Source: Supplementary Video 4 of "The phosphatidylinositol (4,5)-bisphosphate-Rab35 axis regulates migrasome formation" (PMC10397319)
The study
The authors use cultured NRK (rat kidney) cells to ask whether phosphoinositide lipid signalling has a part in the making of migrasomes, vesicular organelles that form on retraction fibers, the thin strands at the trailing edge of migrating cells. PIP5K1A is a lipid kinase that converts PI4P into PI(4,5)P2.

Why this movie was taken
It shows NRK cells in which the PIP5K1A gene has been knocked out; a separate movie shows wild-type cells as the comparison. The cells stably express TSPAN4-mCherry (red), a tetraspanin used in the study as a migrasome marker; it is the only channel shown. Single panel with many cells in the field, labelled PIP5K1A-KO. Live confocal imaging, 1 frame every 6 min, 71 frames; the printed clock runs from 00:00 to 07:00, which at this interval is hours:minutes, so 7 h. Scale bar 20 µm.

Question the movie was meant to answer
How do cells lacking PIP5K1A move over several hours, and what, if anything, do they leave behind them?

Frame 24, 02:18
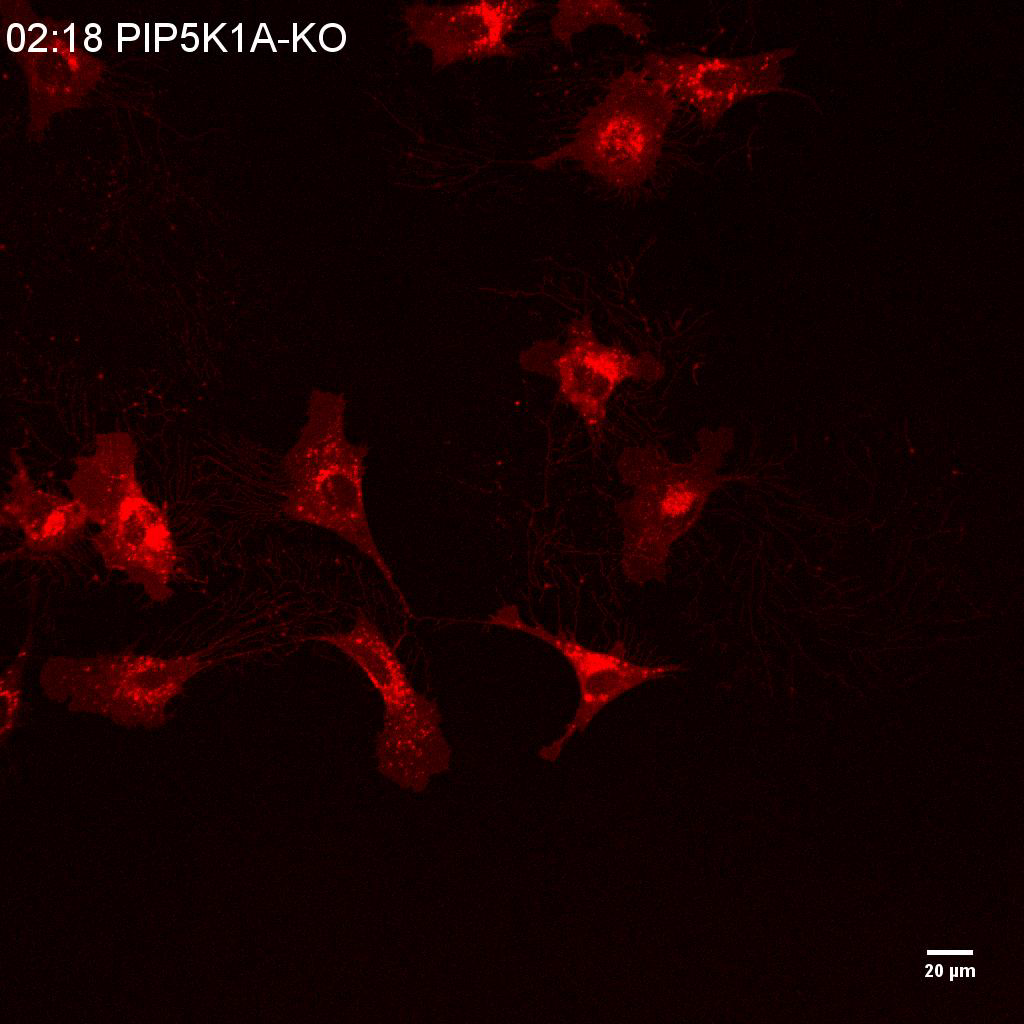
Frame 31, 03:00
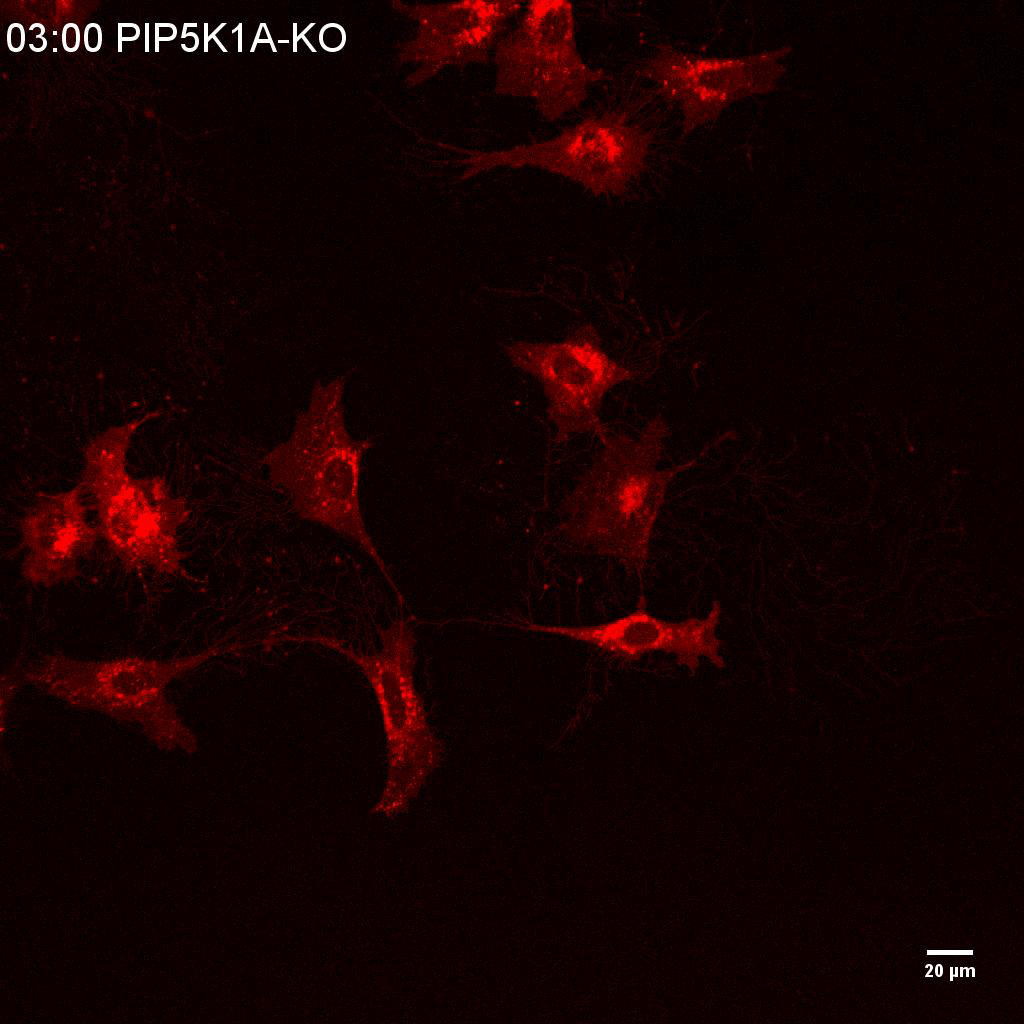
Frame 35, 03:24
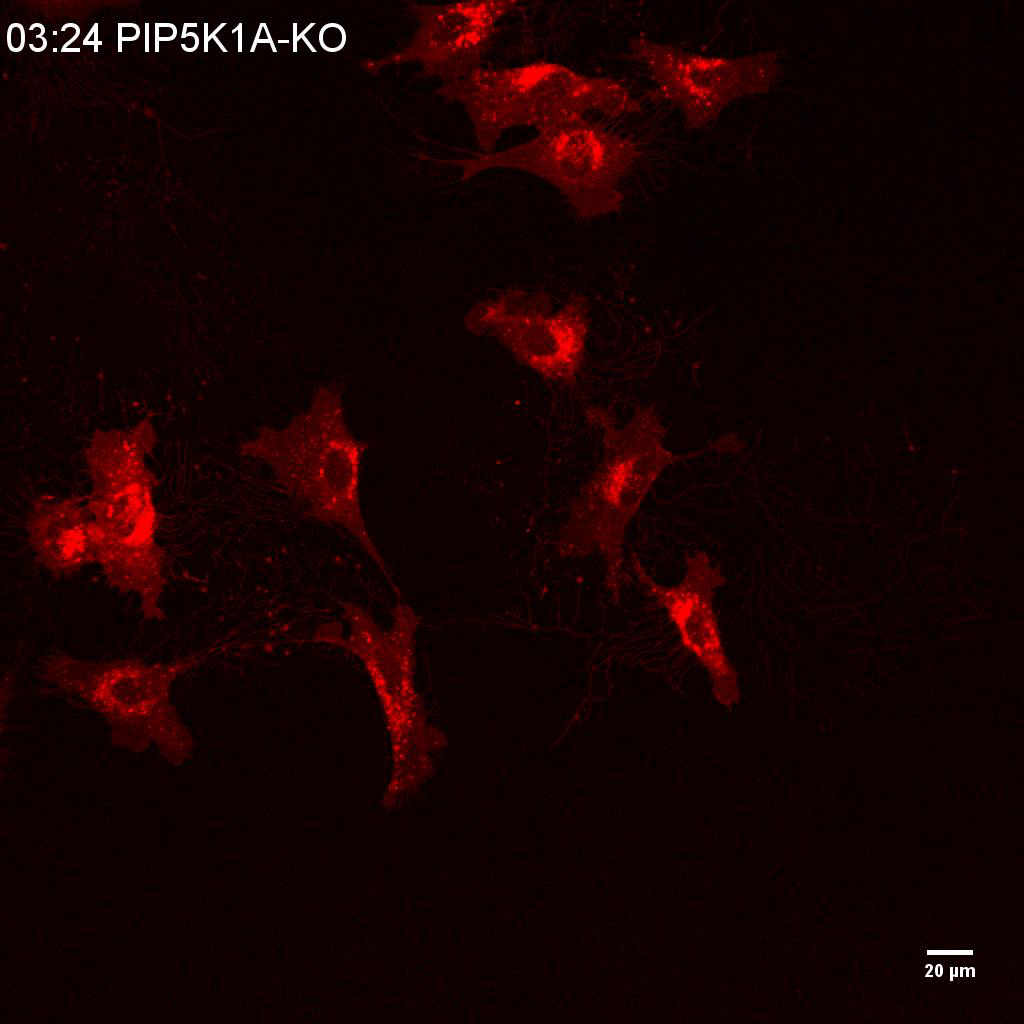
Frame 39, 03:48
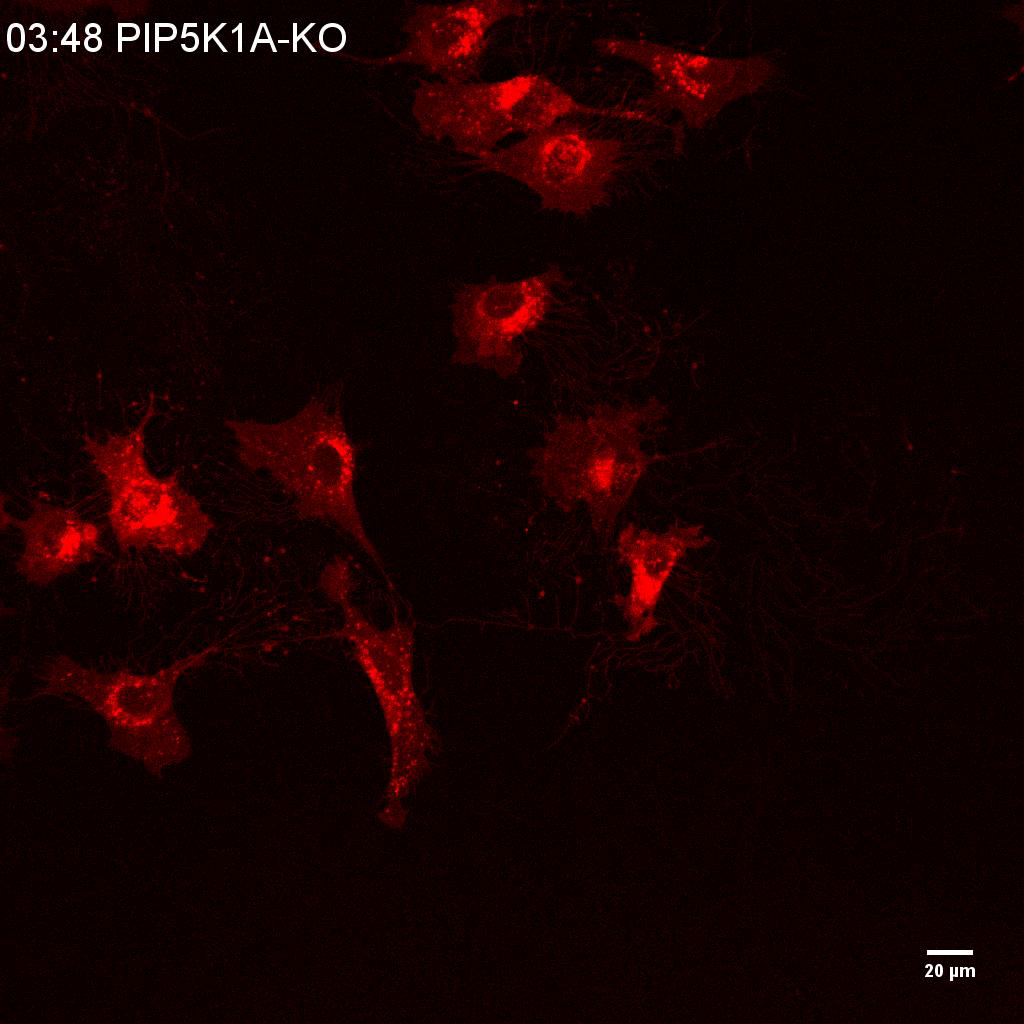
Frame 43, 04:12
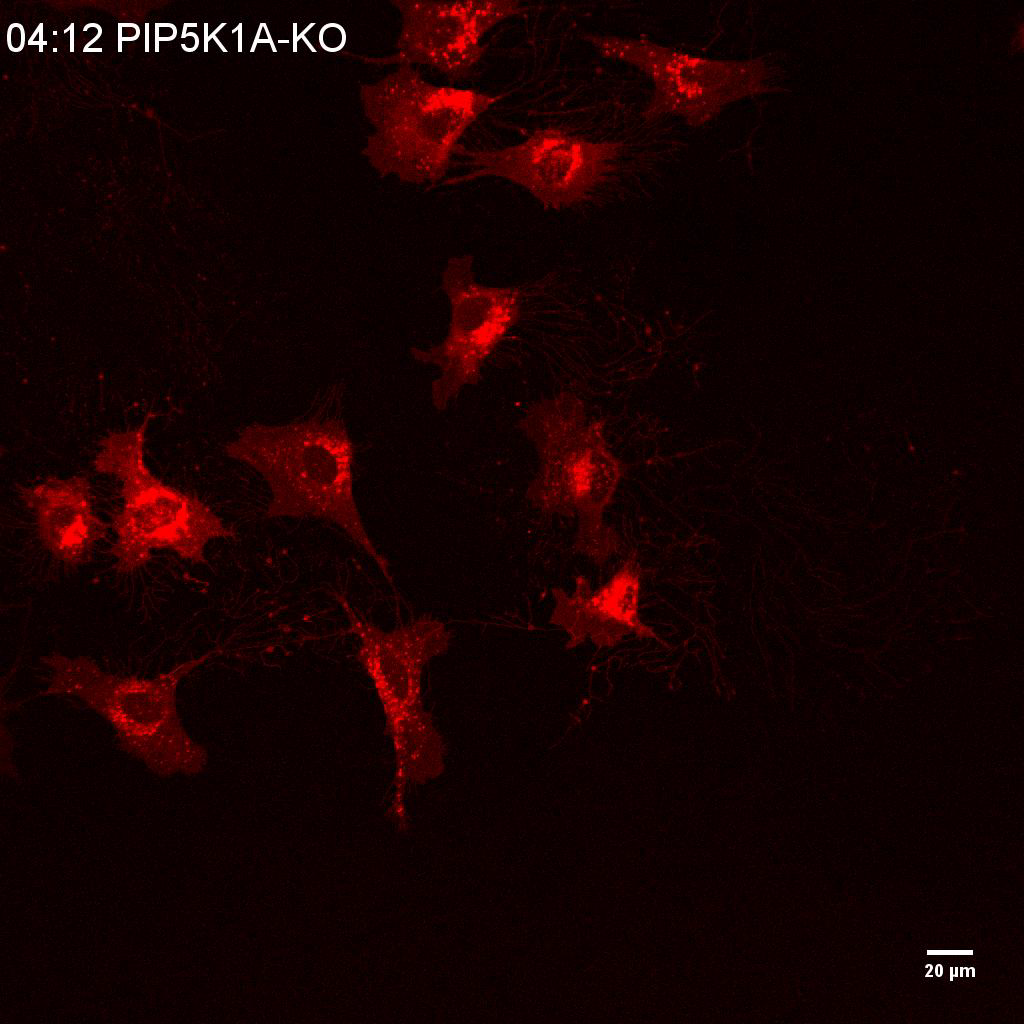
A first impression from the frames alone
Loss of PIP5K1A seems to reduce how many TSPAN4 spots start, more than how far each one grows. Seen: most knockout fibers stay smooth, yet a minority of spots gain TSPAN4 several-fold at a fixed place. My earlier measurements gave about 0.36 dots per 100 µm of fiber here against about 1.6 in wild type, with equal median fiber brightness and only about 10% lower median dot signal. Inference: the kinase may set the chance that a site is licensed, with growth then running on tetraspanin recruitment. Other PIP5K isoforms could license the remaining sites. A detection threshold could produce the same pattern by hiding faint dots.

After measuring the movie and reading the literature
Knockout migrasomes are both dimmer and fewer
In one pair of movies, cells lacking the lipid kinase PIP5K1A leave fibers with fewer spots of a migrasome marker protein, but the spots that do form also stay dimmer, so the shortage cannot be put down mainly to fewer starts.

The first reader saw fewer TSPAN4 dots on knockout fibers, judged the remaining dots nearly as bright, and inferred that the kinase sets the chance of starting a migrasome.

What cannot be tested comes first. There is one knockout and one wild-type movie, and no rescue, lipid probe or isoform data. Cause and mechanism are therefore inferred.

The shortage of bright dots is real in this pair. Fibers are equally bright and sharp, and cell bodies match. The paper already reports fewer migrasomes, about 2.2 to 1.1 per 100 µm, with rescue by active kinase.

The claim that dot brightness hardly differs fails. The knockout/wild-type ratio has no single value: 0.97 at the lowest contrast cut, then 0.58, 0.35, 0.16 and 0.13 as it rises. Counting each persistent track once (612 knockout, 888 wild type) gives 0.90 to 0.15. Loss of starts alone predicts a constant ratio. When I edited the wild-type movie, deleting dots gave an almost flat ratio, while dimming every dot to 0.6 gave a fall like the one observed; dimming to 0.5 or 0.7 fitted no better than deletion. A joint fit gives contrast 0.56 (0.44-0.68) and number 0.71 (0.48-1.06). The near-equal median was largely produced by keeping only dots above a cut. Growing dots (62 knockout, 174 wild type) rise for the same time but more slowly and to a lower peak.

A loss of number is nevertheless there. Faint dots include fiber kinks and crossings. Keeping only round, persistent dots, the ratio at the lowest cut is 0.44-0.63, with intervals below 1; it still falls about fourfold towards brighter dots. Growers at cuts scaled for dimness are 0.69-0.79 of wild type. The roundness filter may discard dim knockout dots unfairly, so the exact number is open.

Other results do not help the reading. Knockout dots start no dimmer and begin growing earlier after exposure, and at 1-2 h moderately bright dots are not fewer. Slightly larger spot area could mean slight blur.

Nearest published work: migrasomes swell first and then grow by TSPAN4 recruitment (PMC9950420); reviews place PIP5K1A in maturation, after nucleation. Dimmer dots after PIP5K1A loss fit that scheme. No figure in the source plots dot brightness or growth in the knockout.

Verdict: fewer bright dots, confirmed and already reported; fewer starts rather than less growth, not supported; both reduced is the best reading, in one movie pair.

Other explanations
R1, number only (the first reader's reading): about 10%. Predicts a constant ratio above texture; not seen in 3 filters or in the edit control.
R2, growth only, starts normal: about 15%. Supported by near-equal faint dots and by one amplitude scale of 0.51-0.62 over densities 1.2-0.05. Opposed by the roundness test (0.44-0.63 at the lowest cut) and scaled growers (0.69-0.79), a check. Not excluded, because a roundness filter drops dim dots sitting on a fiber more than bright ones, and so may lose more KO dots.
R3, focus, gain or bleaching: about 5%. Fiber brightness, sharpness and cell brightness match, percentiles are stable. A plane nearer the glass, dimming raised dots but not fibers, is not excluded; KO dots have slightly larger effective area (5.6-5.9 vs 5.3-5.4 µm2), which fits slight blur as well as biology.
R4, field or clone difference unrelated to the kinase: about 10%; cannot be tested with 1 movie each. Fiber age does not explain it.
R5, other PIP5K isoforms license the rest: not testable here.

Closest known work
PMC10397319 (source, opened): same KO and fall in number, with rescue; does not separate starts from growth. PMC9950420 (opened passages): nearest for mechanism. NRK swellings form with little TSPAN4, then TSPAN4 recruitment accompanies growth and stabilisation; low-TSPAN4 swellings shrink. Same two-stage logic, no PIP5K1A. PMC11473597 and PMC12408842, reviews, opened passages: nucleation by SMS2 foci, then PIP5K1A-PI(4,5)P2-Rab35-integrin maturation, then tetraspanin expansion. They would predict poor expansion after PIP5K1A loss; the passages read give no such measurement. Left as new: only that, in one movie pair, KO dots are dimmer (about 0.55 contrast) as well as fewer, so the apparent fold-loss depends on the counting cut. Six searches found no measurement of dot amplitude in PIP5K1A-null cells; the primary SMS2 paper (Liang et al. 2023) was not found and not read.

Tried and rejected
Number-only: rejected. My earlier draft, mainly growth with near-normal number: weakened after the roundness test and scaled growers. Gain, saturation (at most 0.7% of dots), bleaching and fiber sharpness: matched. Drift: under 4 px KO, 6.1 px WT, corrected. Smaller dot size: not seen; area near the resolution limit. Unfavourable or indecisive: median peak of all exposed tracks 0.85 of WT, CI 0.68-1.03; typical KO tracks start slightly brighter than WT (9.6 vs 7.6 at 0.2 h), and at 1-2 h above 20 KO is not lower (1.35 vs 1.28). Grower peak ratio depends on the cut: 0.66 (CI 0.53-0.81) at 15, 0.83 (0.66-0.92) at 30. Two-parameter point fit in a check failed (nan) and was not used. A check gave no output and was redone as a check.

